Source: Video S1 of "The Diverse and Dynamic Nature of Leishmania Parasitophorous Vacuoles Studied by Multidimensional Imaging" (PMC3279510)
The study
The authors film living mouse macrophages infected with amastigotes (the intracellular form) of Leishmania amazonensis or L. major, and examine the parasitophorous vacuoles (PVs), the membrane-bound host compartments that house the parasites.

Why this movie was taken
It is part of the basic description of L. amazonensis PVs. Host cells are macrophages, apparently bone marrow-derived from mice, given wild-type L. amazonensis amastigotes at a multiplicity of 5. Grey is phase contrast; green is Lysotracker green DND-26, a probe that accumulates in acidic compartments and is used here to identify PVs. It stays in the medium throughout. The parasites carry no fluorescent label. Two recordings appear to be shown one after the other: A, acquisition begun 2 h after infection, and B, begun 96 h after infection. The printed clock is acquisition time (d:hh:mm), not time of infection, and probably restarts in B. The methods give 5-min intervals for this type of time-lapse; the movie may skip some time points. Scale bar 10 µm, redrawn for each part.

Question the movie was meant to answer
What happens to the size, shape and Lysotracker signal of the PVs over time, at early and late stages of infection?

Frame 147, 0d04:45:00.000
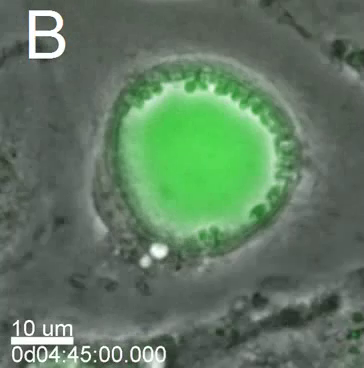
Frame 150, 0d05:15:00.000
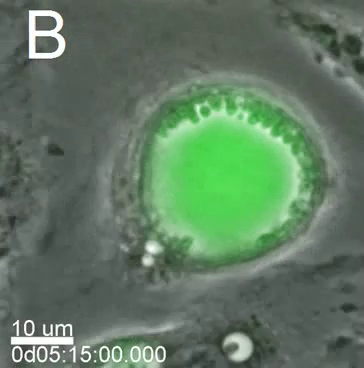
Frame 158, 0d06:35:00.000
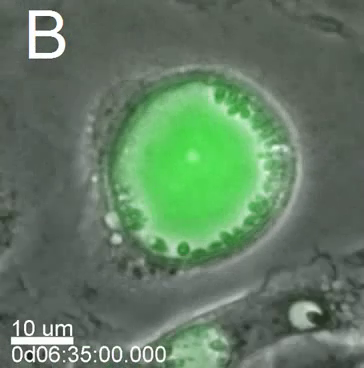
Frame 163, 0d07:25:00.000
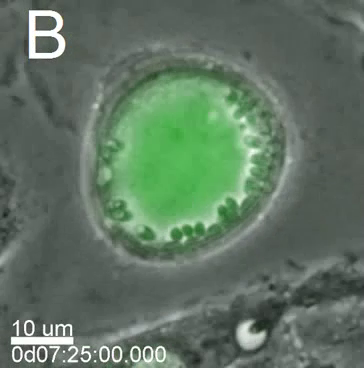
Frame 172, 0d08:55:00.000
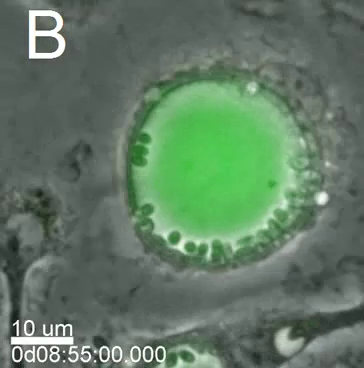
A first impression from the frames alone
The parasite-poor part of the rim repeatedly faces the thick, granular host cytoplasm. Seen: the bare arc lies on or near the side with the granular pad at 4:45-5:15, at 6:35-6:45 and again from 8:25 to about 14:55, after the pad has moved to another flank. A similar match appears around 1d00:45 and 1d05:45. Inference: host vesicles may fuse mainly where they accumulate, adding parasite-free membrane that pushes attached amastigotes away. That one process could explain bare arcs, uneven turning and divergence. Exceptions count against a strict rule: at 0:00 and 21:35 parasites lie beside granules, and granular material is also noted outside the crowded flank at 1d11:15. The bare rim is often blurred and sloping, so parasites there could simply be out of focus.

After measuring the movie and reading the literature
Parasite-free vacuole wall tends to face host cytoplasm
In one vacuole of one infected macrophage, the wall facing the thickest host cytoplasm was among the emptiest third of the rim in 23 of 28 scored frames while both shifted round the cell by about one turn; the cause is untested, and the vacuole's growth argues against new membrane pushing the parasites aside.

Amastigotes of L. amazonensis line the wall of a giant vacuole in recording B, but unevenly. The first reader saw that the empty stretch tends to face the thick, granular side of the host cell, and suggested that vesicles fusing there push parasites away.

The tests that would decide the cause, 3D imaging and tagged host membrane, cannot be run here. The fully automatic granularity test found no relation, though it also picked up neighbours, debris and rim parasites. What follows rests on manual scoring by someone who had seen the movie, in one vacuole of one cell.

The spatial pattern is mostly there. After unwrapping the rim in all 230 frames, the main empty stretch travels clockwise about 220 degrees, halts for some 60 frames, then travels another 145 degrees. In 28 masked, shuffled, rotated images, the wall facing the pad lay in the emptiest third of the rim in 23 (16 of 19 high-confidence); median percentile 0.16 against 0.63 opposite. In the reader's interval it was 7 of 8. Every time-shifted pairing and constant offset gave a less empty wall. The centres agree less well: within 45 degrees in 17 of 28; against a random fixed offset p=0.035, or 0.14 for high-confidence frames. The match is poor at frames 126-134, 166-182 and late.

"Repeatedly" needs care. Rim parasites drift in the same direction as the empty arc, so the simplest account is one asymmetric arrangement turning slowly, about two episodes. It is not rigid: arc, parasites and outside texture moved at 5, 3 and 1 degrees per frame in frames 140-165.

The mechanism is not supported. If fusion added bare wall, the bare fraction should grow with the vacuole. It roughly halved, from 0.40 to 0.20, with one small rise on the way, while the radius rose from 13.7 to about 17 um, and rose to 0.34 when growth stopped. Parasite division could mask insertion, so this is evidence against, not exclusion. The authors report LAMP1 apparently concentrated at parasite poles. Bare arcs have a slightly broader edge (10 against 8 px), so some parasites may be out of focus.

Of three other movies opened, none shows parasites or cytoplasm. Recording A's single parasite follows no fixed side. Fig 1A shows a vacuole with bare wall towards DAPI bodies that look like host nuclei; Fig 3A has parasites beside granular cytoplasm. The passages read do not discuss orientation, and searches found no report of it. It is a modest single-cell lead.

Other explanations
1) Localised vesicle fusion inserts parasite-free membrane and pushes parasites away (about 8%). The tests it needs (tagged host membrane, fusion sites, labelled parasites in 3D) cannot be run on these files. The indirect growth test came out against it: radius rose from 13.7 to about 17.0 um (frames 118-279) while the bare fraction went 0.40, 0.32, 0.37, 0.19, 0.21 in successive windows, then 0.34 after frame 286 when the radius stopped growing and fell to 16.2 um. The 0.32 to 0.37 step came during growth and goes the other way; parasite division could mask insertion. The paper reports LAMP1 apparently higher at parasite poles, not on bare wall. Pad green puncta are slightly stronger than opposite (SD 1.28 v 1.02, display units), which is weakly for it but could be PV glow.

2) Focus or tilt: parasites on the pad side lie outside the focal plane (about 22%, may be partial). For: green edge broader in bare arcs (median 10 v 8 px); concentric fringes and blurred bodies there late. Against: some bare arcs are sharp-edged (frame 124). A z-stack is needed and does not exist for this cell.

3) Coincidence of two slowly moving features in one cell (about 15%): p=0.035, or 0.14 in high-confidence frames.

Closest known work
Nearest: PMC3279510 (opened, source). Same: this movie, posterior-pole attachment, uneven wall occupancy visible in Fig 1A. Left as new: the angular relation of the bare wall to host cytoplasm over time and the shared slow turning, in one cell. PMC2998430 (opened by keyword): same group, live fusion of L. amazonensis PVs with L. major promastigote PVs; passages returned do not relate parasite position to host cytoplasm. PMC11981147 (opened by keyword): VAPA associates with communal PVs and lipid bodies lie close to PVs; passages returned do not compare bare and occupied wall. PMC7297907 (opened; position keywords gave no match). PMC4900624 (not opened; abstract opening): CD36 and PV maturation. Seven searches returned no title or abstract opening on parasite-poor wall orientation or co-rotation. Polarised handling of MHC class II at posterior poles is cited in the source Discussion; that paper was not opened.

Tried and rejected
Whole-rim granularity v parasite texture: no correlation, rejected as a test because of contamination. Automatic pad finder: differed from manual scoring by a median 23-25 deg; not used for inference, and the bare-arc match was not re-tested with it. Strip cross-correlation: direction usable, speed unreliable (low peaks). Repeated frames: none. Bleaching: PV green falls through B, so thresholds were relative to each frame and parasite texture came from the red/blue average. Lead or lag of pad and bare arc: not measured; 28 samples are too few. A second independent scorer, a z-stack and tagged host membrane would be needed and are not available.

